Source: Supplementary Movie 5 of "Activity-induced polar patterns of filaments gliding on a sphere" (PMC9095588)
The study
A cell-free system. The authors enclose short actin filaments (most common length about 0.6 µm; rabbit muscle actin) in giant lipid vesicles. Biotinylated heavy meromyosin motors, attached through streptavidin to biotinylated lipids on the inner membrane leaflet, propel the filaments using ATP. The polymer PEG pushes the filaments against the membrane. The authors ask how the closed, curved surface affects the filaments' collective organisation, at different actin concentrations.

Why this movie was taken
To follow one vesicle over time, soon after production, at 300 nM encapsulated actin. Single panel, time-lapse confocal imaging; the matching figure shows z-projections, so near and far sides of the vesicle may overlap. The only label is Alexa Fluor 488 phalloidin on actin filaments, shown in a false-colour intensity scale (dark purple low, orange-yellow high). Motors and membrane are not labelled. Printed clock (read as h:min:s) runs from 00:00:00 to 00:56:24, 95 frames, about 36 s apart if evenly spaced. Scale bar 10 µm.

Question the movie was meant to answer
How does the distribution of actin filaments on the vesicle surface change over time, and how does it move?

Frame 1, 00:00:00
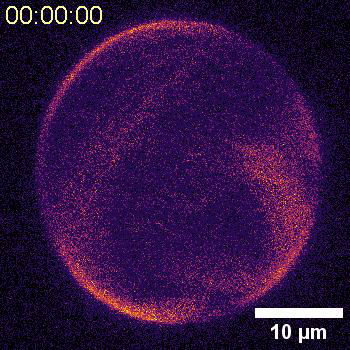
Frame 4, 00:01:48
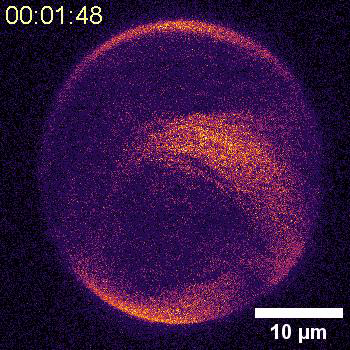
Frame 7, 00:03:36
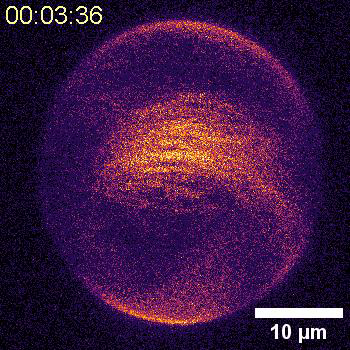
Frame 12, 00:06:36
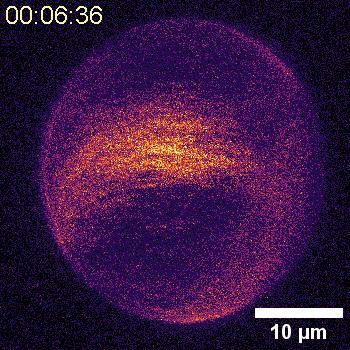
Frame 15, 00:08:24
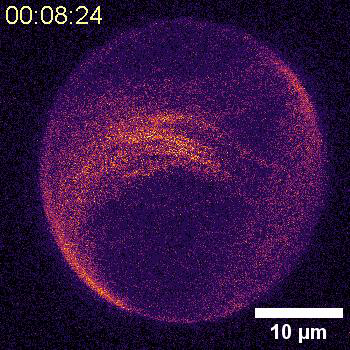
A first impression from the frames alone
The early vesicle may already hold one tilted belt with two depleted eyes, not separate unrelated bands. Seen: the mid-face stream runs from the trailing flank to the opposite flank, while upper-rim and lower-rim actin both shift the other way, toward the trailing flank. Two actin-poor zones lie between these flows, one below the stream and one between it and the upper rim. Established: an aligned layer on a sphere must have defects of total charge +2, for example two vortex cores. Inference: opposite motion on face and rims is what a circulating belt would give if the rims carry its return limb, with the two depleted zones as its eyes. By about 00:09-00:11 the second wave invades the upper zone and only the lower eye remains. The key early event could then be loss or displacement of one eye, rather than simple merging of independent streams.

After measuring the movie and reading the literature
Opposed early actin streams, not one belt
In one vesicle, actin at first flows opposite ways around two empty areas, but the upper counter-flow reverses within about ten minutes and the authors' flattened maps show separate streams rather than one closed belt; the later vortex circles an upper-left empty area, not the lower one.

The test that would settle this, mapping flow on both hemispheres from raw image stacks, cannot be run on a projected movie. The far side is known here only from five published maps.

The motion the first reader saw is real in this one vesicle. Actin crosses the face to the left while the upper-rim arc turns clockwise and the lower-rim arc counter-clockwise, so both rims move right. Testing the rim sides on their own, without the face stream, gives the same opposite senses in frames 1-10 (p=0.02 or less). The upper arc travels before it leaves. A second vesicle at the same concentration (Movie 6) starts in the same way, so early opposed flow holds in 2 of 2 measured.

The belt does not follow. The topological argument needs a covered sphere, and the paper says streams and vortices cover only part of it. The authors' map at 0 min shows five separately arrowed streams with gaps and no far-side limb joining the rim arcs. At 10 min the far-side arc under the upper empty zone points left, the wrong way for a loop. Neither ring is closed at the start: 64% filled around the lower zone and 17% around the upper. In fairness, the upper ring reaches 78% by frame 10, and the 0 min map can be read as a broken, sinuous belt.

The reader was right that the upper counter-flow is lost early on the visible face. It reverses between about frames 9 and 28. The reader was wrong that the lower eye is what remains. The lower rim empties and the left rim fills, net motion around the lower zone is undetectable after frame 45, and the maps at 20, 30 and 40 min show one vortex closed round an upper-left void. Whether that void is the early upper zone, displaced, is untested.

How one state becomes the other is inference. The early lower-rim stream appears to climb the right flank and become the second wave, but a ridge follower lost it and a flank test could not separate it from chance. The change is gradual, since weak lower motion persists to about frames 38-45. Movie 6 ends differently, as two concentric vortices, so it does not repeat the outcome.

The paper already plots these streams and their merger. What is left is a measured early opposition and its reversal, with a possible hand-over of circulation seen in one vesicle.

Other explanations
1. One tilted belt with two eyes, about 7%. For: opposite flow on face and rims; opposite senses around the two zones; sinuous path at 0 min. Against: no rigid single-axis rotation moves both silhouette arcs right (geometry with; a sinuous or off-silhouette belt escapes this); gaps in both rings; wrong far-side direction at 10 min; the paper says streams and vortices cover part of the surface and are not bound by charge +2, so two eyes are not required.

2. A real, short-lived pair of counter-rotating partial loops sharing the face stream, about 18%. For: both rim sides significant and opposite in frames 1-10; same in Movie 6. Against: upper counter-flow is gone by frames 11-20; gaps remain. It differs from the best reading mainly in how coherent the streams are, which a projection cannot decide.

3. Projection artefact or fading in place. Rejected for the motion; the depth of rim actin remains uncertain.

4. Whole-vesicle rotation. Rejected: the two rims turn in opposite senses in the same frames.

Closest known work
PMC9095588 (source, opened) is nearest. Same: this vesicle, its opposed streams, merger and final vortex. Left as new: only the measured early opposite circulation, its reversal at the upper rim, and the point that the final vortex is not around the lower void.
PMC10039078 (opened, passages): rotating cell spheroids with four +1 vortices and two -1 saddles. Same: several vortices on a sphere. Differs: closed cell layer, so the total-charge rule applies.
PMC4563374 (opened by keyword, no match): alignment model of agents on a sphere.
PMC11929451 (abstract only): vortex reversal of bacteria in flat wells.

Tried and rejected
- Exact colour-table inversion was poor; monotonic luminance used.
- First optical flow gave no output; replaced. Vectors in dark areas not used.
- Whole-ring sign tests mix the face stream with the return limbs, so I added rim-side tests. In these, the right flank in frames 9-18 and 17-28 is not distinguishable from shuffles (p=0.92, 0.87), which weakens the claim that the lower stream becomes the second wave. The face side in the same windows is also not significant (p=0.36, 0.37), although the wave is visible there, so null results in this sector test carry little weight.
- The greedy ridge follower jumped from the lower-rim stream to the next arrival near frame 15.
- Final-axis ring sees only 55% of azimuths.
- Face-front motion exceeds the paper's 45 nm/s if read as filament speed; an oblique front can do this, so no speed claim.
- Movie 6 has a brightness step and drift; only position was corrected.
- Literature searches found no hand-over of this kind; the index is limited.

